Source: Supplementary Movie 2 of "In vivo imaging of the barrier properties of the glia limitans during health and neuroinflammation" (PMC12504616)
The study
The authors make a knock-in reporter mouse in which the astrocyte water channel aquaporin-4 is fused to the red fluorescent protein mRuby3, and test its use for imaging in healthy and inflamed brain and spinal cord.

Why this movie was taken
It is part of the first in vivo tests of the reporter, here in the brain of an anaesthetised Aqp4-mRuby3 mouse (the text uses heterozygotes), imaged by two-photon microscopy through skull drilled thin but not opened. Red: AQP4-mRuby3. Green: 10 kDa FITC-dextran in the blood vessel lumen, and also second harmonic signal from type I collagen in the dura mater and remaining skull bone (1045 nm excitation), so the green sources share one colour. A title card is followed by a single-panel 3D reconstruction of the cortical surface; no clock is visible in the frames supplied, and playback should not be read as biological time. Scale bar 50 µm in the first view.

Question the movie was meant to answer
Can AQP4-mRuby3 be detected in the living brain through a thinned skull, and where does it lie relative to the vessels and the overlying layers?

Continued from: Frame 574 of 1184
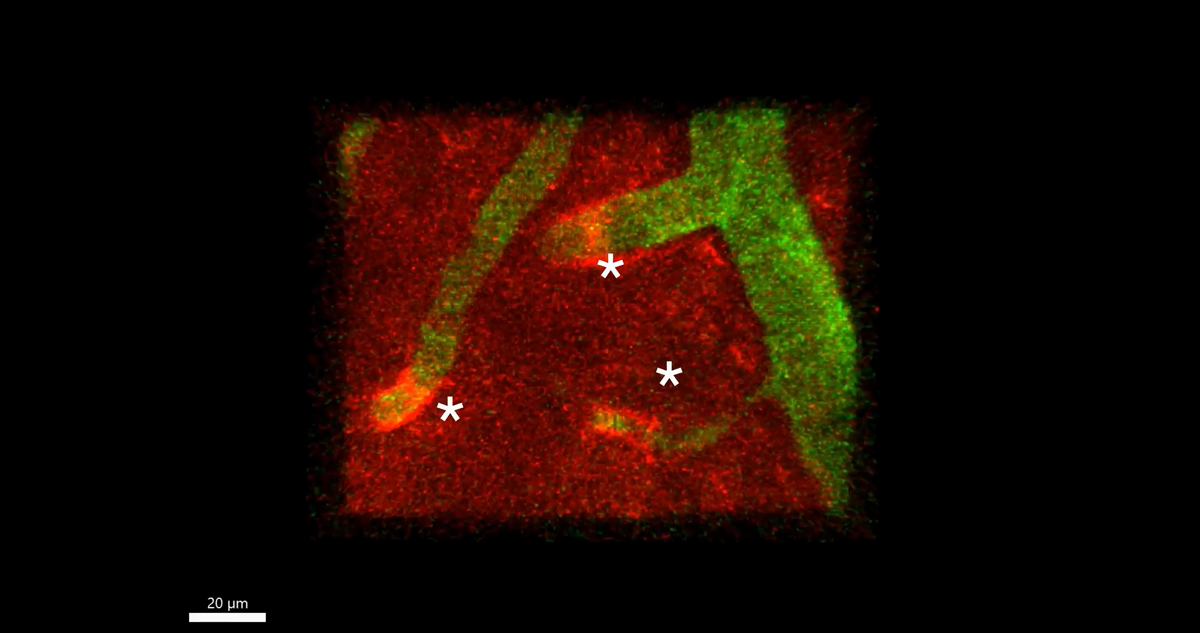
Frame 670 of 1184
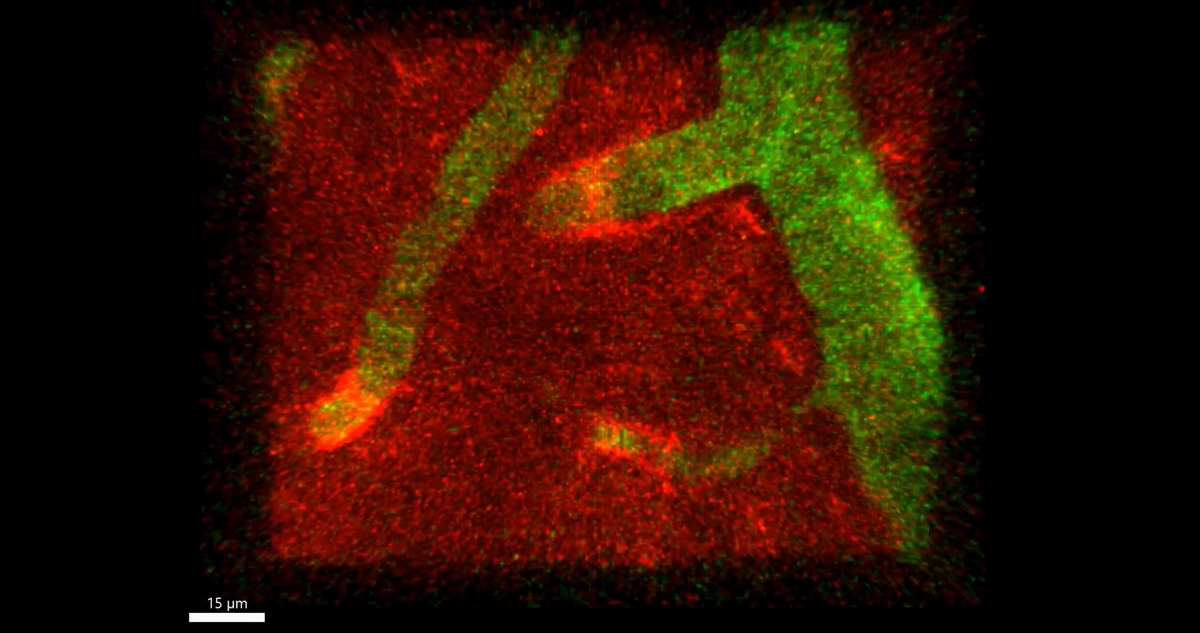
The astrocyte sheet and its vessels show no biological change. The view moves closer and then nearly holds. The asterisks fade after tissue slides beneath them, and in passing the third lies next to the thinnest branch's collar, so it probably marked that entry point.

At the longest branch, the AQP4-mRuby3 sheath flares at its mouth into the surrounding endfeet, supporting continuity between superficial and perivascular glia limitans. The branch shows a small step just before this collar, perhaps where it bends downward, so endfeet probably enclose it only after it starts to dive.

In the angle between trunk and thickest branch, a strip a few micrometres wide, weak in both signals, separates dextran from an AQP4 streak. It could contain vessel wall, pia and perivascular fluid space, none labelled here, although shadowing by the vessel could also darken it. The thinnest branch still has a nearly dextran-free stretch before the trunk's spur, leaving their connection unproven.

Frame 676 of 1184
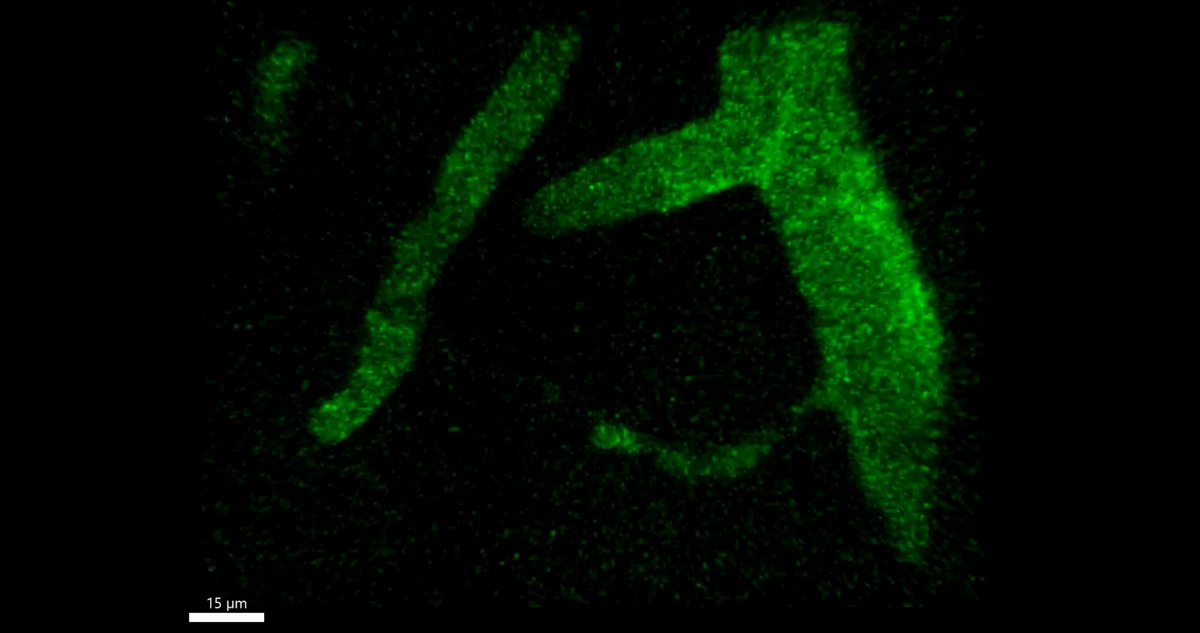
The blood columns continue through the astrocyte collars, so the collars surround open lumens rather than marking vessel ends. The tissue is unchanged; the authors have abruptly hidden AQP4-mRuby3, leaving only dextran. In the thickest branch, dextran runs without a break beneath the former crossing band and fades gradually to its tip, supporting endfeet lying over the vessel. The flared collar and band leave no matching dextran shape, so they are not bleed-through from the blood signal.

At the collar of the longest branch, dextran is at least as bright as just before it. In the thinnest branch it dims at a narrow neck and then becomes nearly twice as bright at its end, as a lumen turning toward the line of sight could. A faint thread now nearly bridges this branch to the trunk's spur, making a connection more likely. The longest branch's step persists in the lumen, but slight tissue movement during scanning could also produce it.

Dextran shows no obvious halo around the vessels, consistent with an intact blood–brain barrier, though weak leakage could go undetected.

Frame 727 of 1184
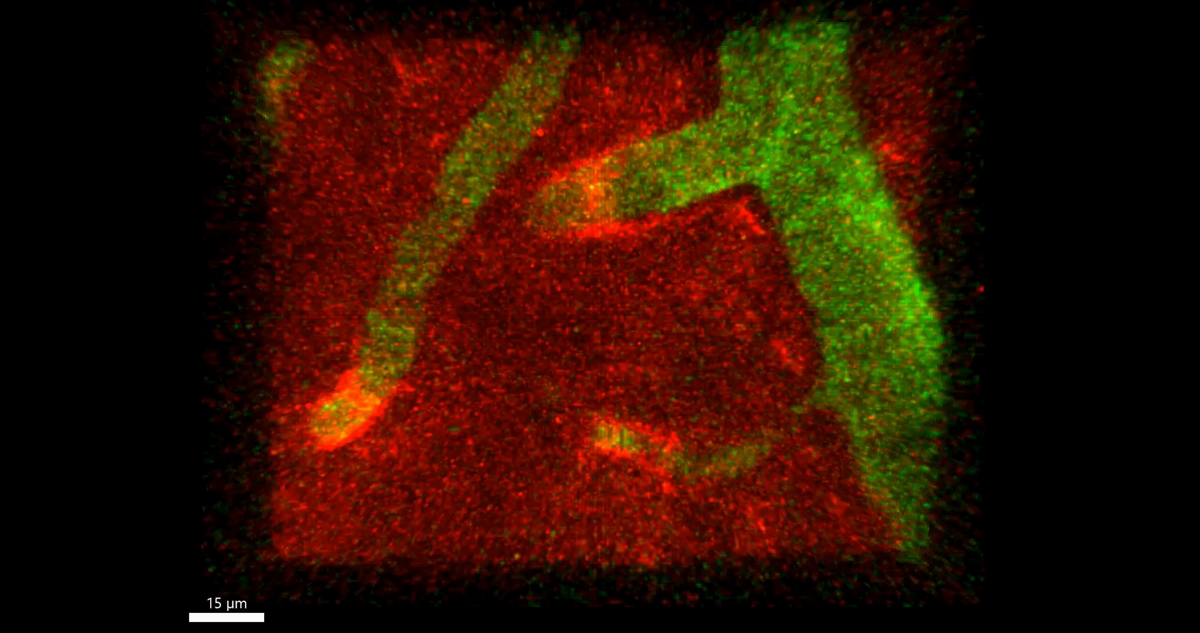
The astrocyte endfeet and blood columns are unchanged; the AQP4-mRuby3 signal is simply switched back on over an unaltered dextran view, so sheath and lumen can be matched directly. At the longest branch, AQP4 returns as bright rims outside the same dextran core and starts abruptly about 12–15 µm past the lumen's small step. The step therefore lies before the enclosed stretch and does not itself mark the point of entry.

In the thinnest branch, the AQP4 collar covers both the bright end and the narrow neck of dextran behind it, while the stretch nearer the trunk stays bare. The neck thus sits where endfeet take over the vessel, perhaps because it bends or tapers there; constriction cannot be judged from one static volume.

The sheet's centre is only about a tenth duller than its surroundings and has no dextran-filled vessel above it, so a vessel shadow is an unlikely cause there. Uneven depth or overlying bone is more probable than missing endfeet.

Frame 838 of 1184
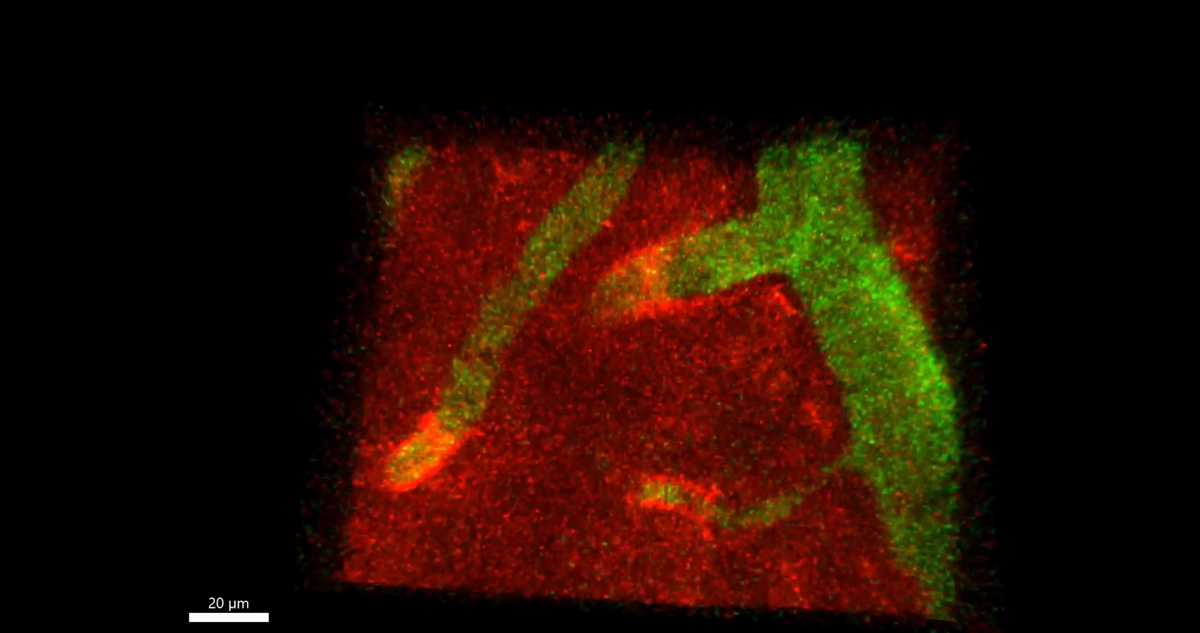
AQP4-mRuby3 continues beneath the pial trunk without an obvious break, so the trunk probably rests on the superficial glia limitans rather than interrupting it. The tissue is unchanged: the authors hide dextran to isolate AQP4, then restore it and tilt the view. With dextran hidden, AQP4 fills the trunk's former footprint at about four-fifths of the surrounding level, close to the sheet on its far side and lower than on its near side. Removing dextran raises it only slightly, so the blood signal had outshone the AQP4 more than covered it. The remaining deficit fits a mild shadow, since haemoglobin is known to darken tissue below surface vessels (PMC4332216), although a thinner or deeper sheet would look the same.

The entry points keep their shapes without dextran. At the thickest branch, a band joins AQP4 lines on both sides, as a lip of endfeet bridging the vessel should. The longest branch has a dense collar with pointed extensions into the sheet, while the thinnest has two patchy rims, probably partly limited by resolution.

After tilting, dextran links the thinnest branch to the trunk's spur in a nearly continuous thread, making their connection quite likely; the earlier gap probably reflected weak signal rather than absence of a vessel.

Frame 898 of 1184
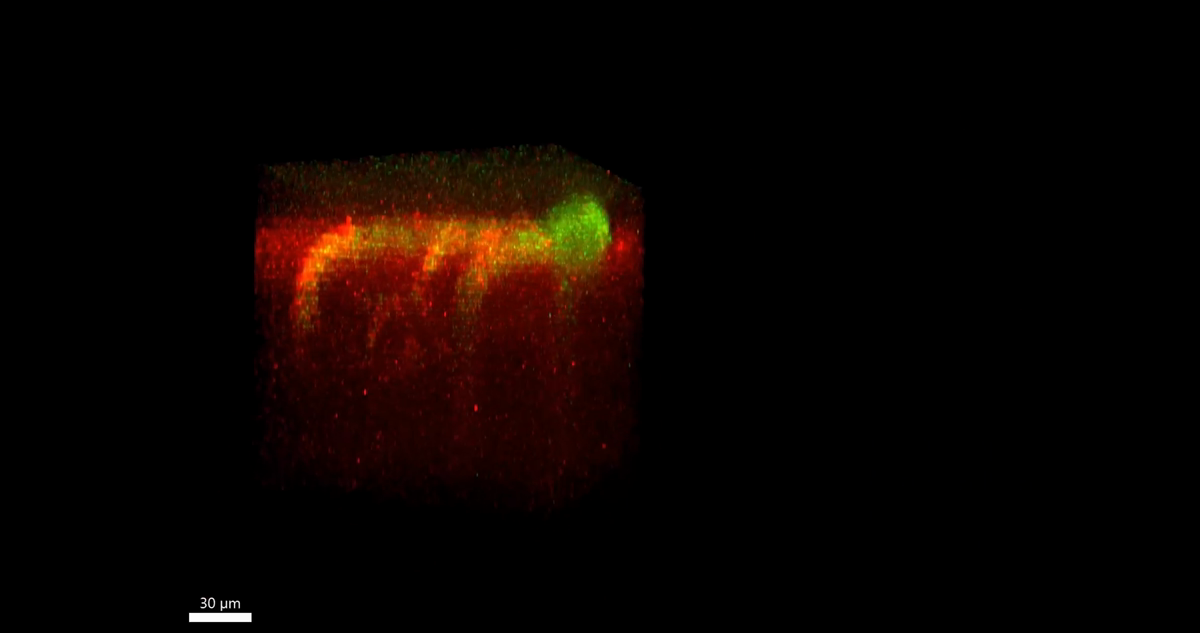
The astrocyte sheath follows vessels down into the cortex, the clearest evidence so far that superficial glia limitans becomes perivascular. The tissue is unchanged; the view has turned from above to side-on. The longest branch runs along the surface, then curves down for roughly 50 µm, with AQP4-mRuby3 starting at a small raised lip over the bend and overlapping dextran along most of the descent. The thinnest and thickest branches descend similarly, and a faint oblique tail runs deeper, probably from the thinnest. These curved and slanted courses are hard to explain by axial blur, an alternative raised earlier.

The trunk, about 30 µm across, projects above the AQP4 layer but has its lower part at the same level, so it is probably nested in a groove rather than simply resting on the sheet, as the last note put it. Sheath signal fades with depth, probably from weaker detection rather than the end of endfoot coverage: in the study's companion movie of this reporter through an open cranial window, AQP4-lined vessels can be followed far deeper. The faint dextran streak beneath the trunk could be another branch or blur.

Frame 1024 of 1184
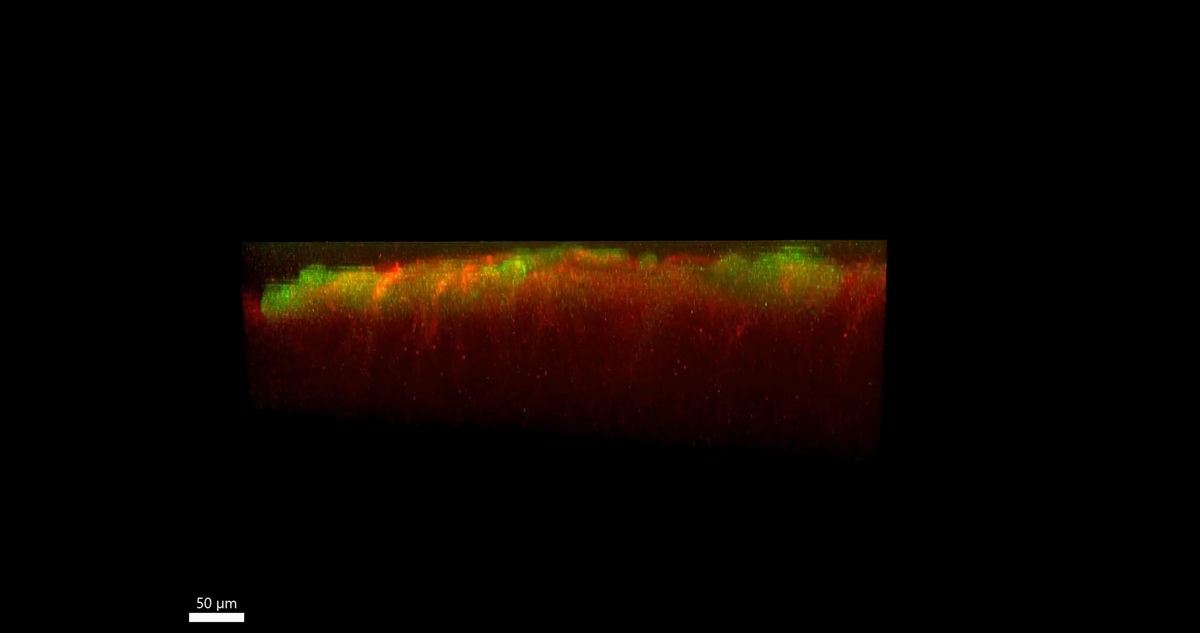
The same layout holds across the wider cortex: pial vessels lie along the upper face of one gently curved AQP4-mRuby3 sheet, and sheathed branches descend from it. The tissue is unchanged; the authors have restored the cropped volume, first sideways and then front to back, while viewing it from the side. The three entry points still show curved, AQP4-rich descents, though restored vessels now overlap them in projection. Faint streaks elsewhere suggest more penetrating vessels, but few show clear dextran.

A broad dextran mass at the far end, over 100 µm across, dips into the AQP4 level. It is probably a large pial vein or several vessels overlapping, and AQP4 looks weak there partly because blood signal covers it. The sheet's slope could be cortical curvature or tilted mounting.

The faint dextran streak noted beneath the trunk stays straight below the lumen as the view shifts, and carries little AQP4, favouring axial blur over a branch.

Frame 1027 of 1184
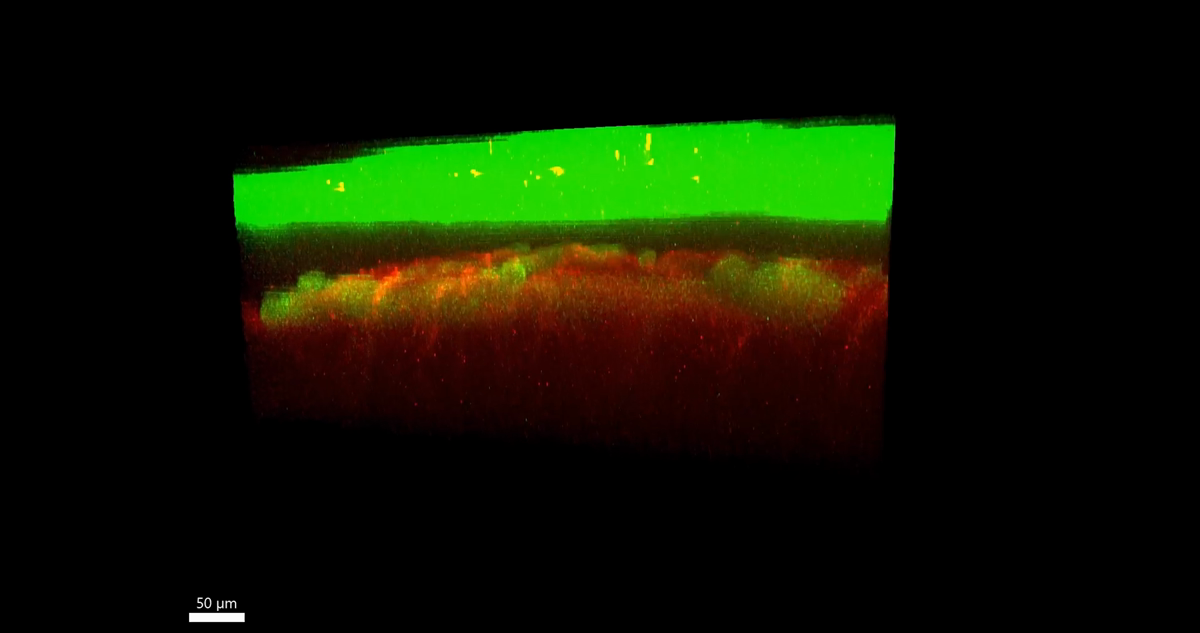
The cortex regains its full set of coverings in the view: collagen of dura and residual bone outside, a dim meningeal gap, then pial vessels along the AQP4-mRuby3 sheet, with signal fading into the tissue. Nothing biological has changed; the authors abruptly restore the digitally removed lid and tilt the view slightly. AQP4 keeps its place well below the collagen, so the channel was detected through an apparent 45–85 µm of covering, though saturation and tilt make that thickness approximate.

The gap, roughly 20–45 µm deep, narrows where the sheet arches up. Rounded vessel profiles project into it, as pial vessels in subarachnoid space should, which favours more than the "subdural space" the authors labelled earlier. Faint haze beneath the collagen could be arachnoid collagen or spread from the intense signal.

The broad dextran mass shows two profiles, about 30 and 80 µm across, favouring at least two vessels over one vein. The dual-channel flecks overlap only the lid, again excluding endfeet.

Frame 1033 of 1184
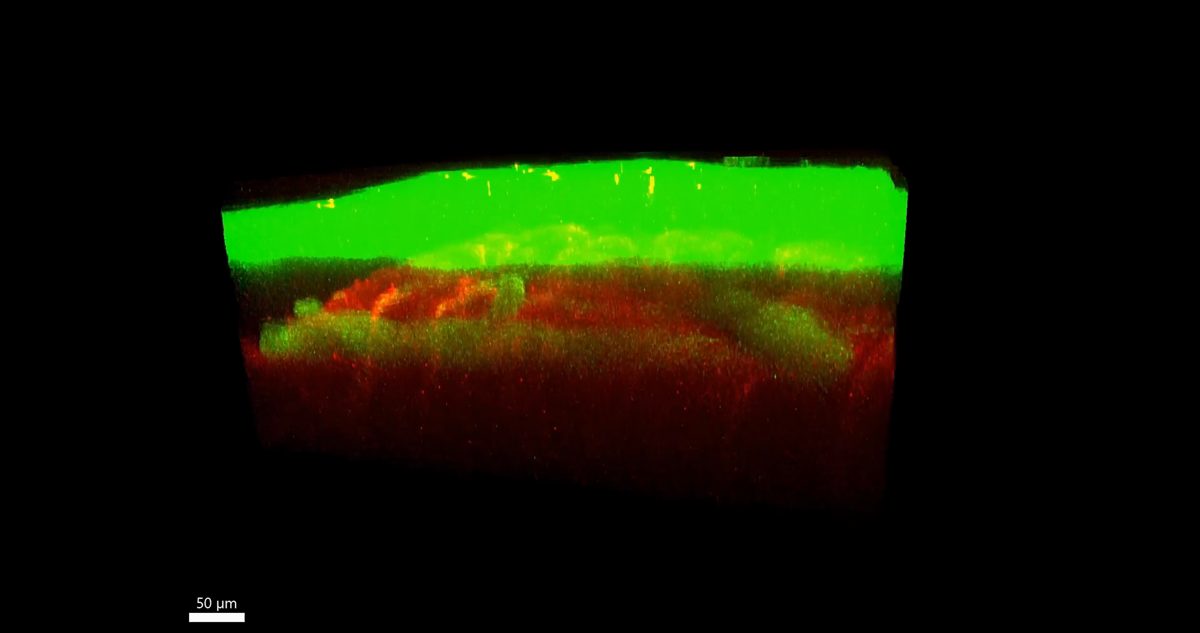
The cortex and its coverings are unchanged; the view rocks through edge-on, so the AQP4-mRuby3 sheet spreads into depth while part of it comes to overlap the collagen. Scalloped AQP4 and vessel outlines now show within the lid, but they were clear of it moments ago, so this is projection, not AQP4 in dura.

The dual-channel flecks collapse into one line along the outer face, then reverse their order, as objects in a single superficial plane would. In that near-level view the covering spans roughly 45–70 µm, so the earlier 85 µm upper figure was probably inflated by tilt.

The broad dextran mass draws out into one oblique tube about 45 µm wide, continuous with the smaller profile. This corrects the last note: a single bending or branching pial vessel, perhaps a vein, now seems likelier than two. It is probably the oblique trunk seen earlier from above, where it measured nearer 30 µm, so axial blur and tilt probably exaggerate its width here. Beside the long pial trunk, the AQP4 at the entry points separates into curved streaks, fitting sheaths of descending branches.

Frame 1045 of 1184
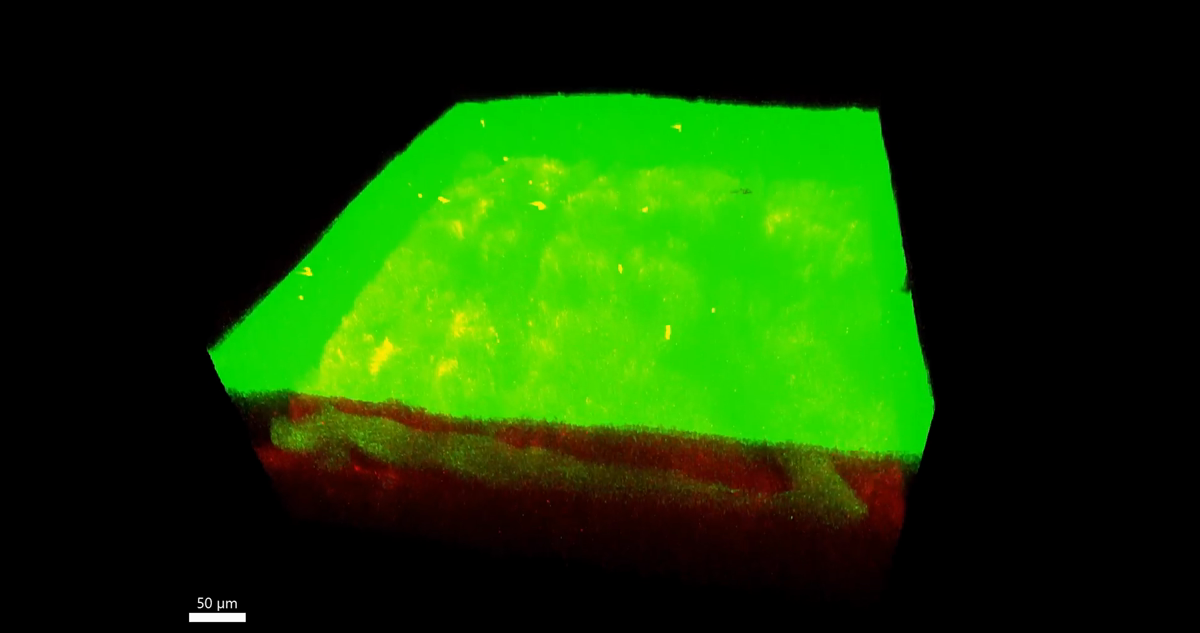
The astrocyte sheet and its coverings are unchanged; the view climbs from nearly edge-on to oblique from above, so the collagen lid comes to cover most of the AQP4-mRuby3. At the entry points, the bright AQP4 streaks pass behind the collagen's lower edge one after another and stay recognisable through it, showing again that apparent mixing with dura is projection. The AQP4 patches keep their arrangement while the dual-channel flecks sweep across them, as expected of two separate depths. The sheet's straight side border parallels the lid's, so it is probably the edge of the imaged volume, not a limit of endfoot coverage.

The long pial trunk now seems to converge with the oblique vessel, which may be a junction, though overlap is possible. AQP4 appears on both sides of the trunk's broad end, fitting a vessel nested in the sheet. The collagen gaps seen early on are not evident, probably because the brightened display saturates the lid.

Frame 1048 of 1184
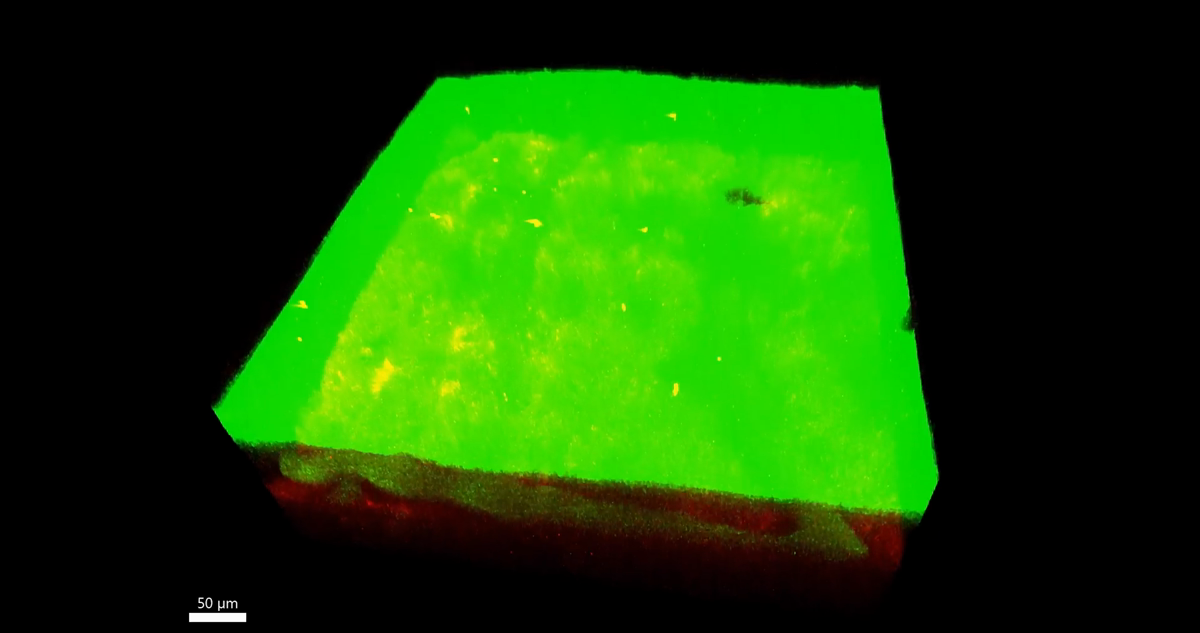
The cortex and its coverings are unchanged; the view keeps climbing, so the line of sight passes more directly through the collagen of dura and residual bone. A dark slit, just detectable before, opens to roughly 30 µm wide, and a notch in the lid's side border deepens. The slit is probably the large gap seen early on, still partly hidden by its own walls. Tilt alone does not explain how small it looks: early on, at a similar tilt and a dimmer display, the gap was wider and collagen texture surrounded it. The brightened display therefore still hides the gap's fainter margins and the smaller gaps.

The gap behaves like an opening through much of the collagen's depth, fitting a marrow or vascular space in thinned bone. It looks dark rather than AQP4-filled, while the neighbouring AQP4-mRuby3 patch draws closer to it, as a deeper source should when the view steepens. The outer flecks shift the opposite way relative to AQP4, again separating the covering from the astrocyte sheet.

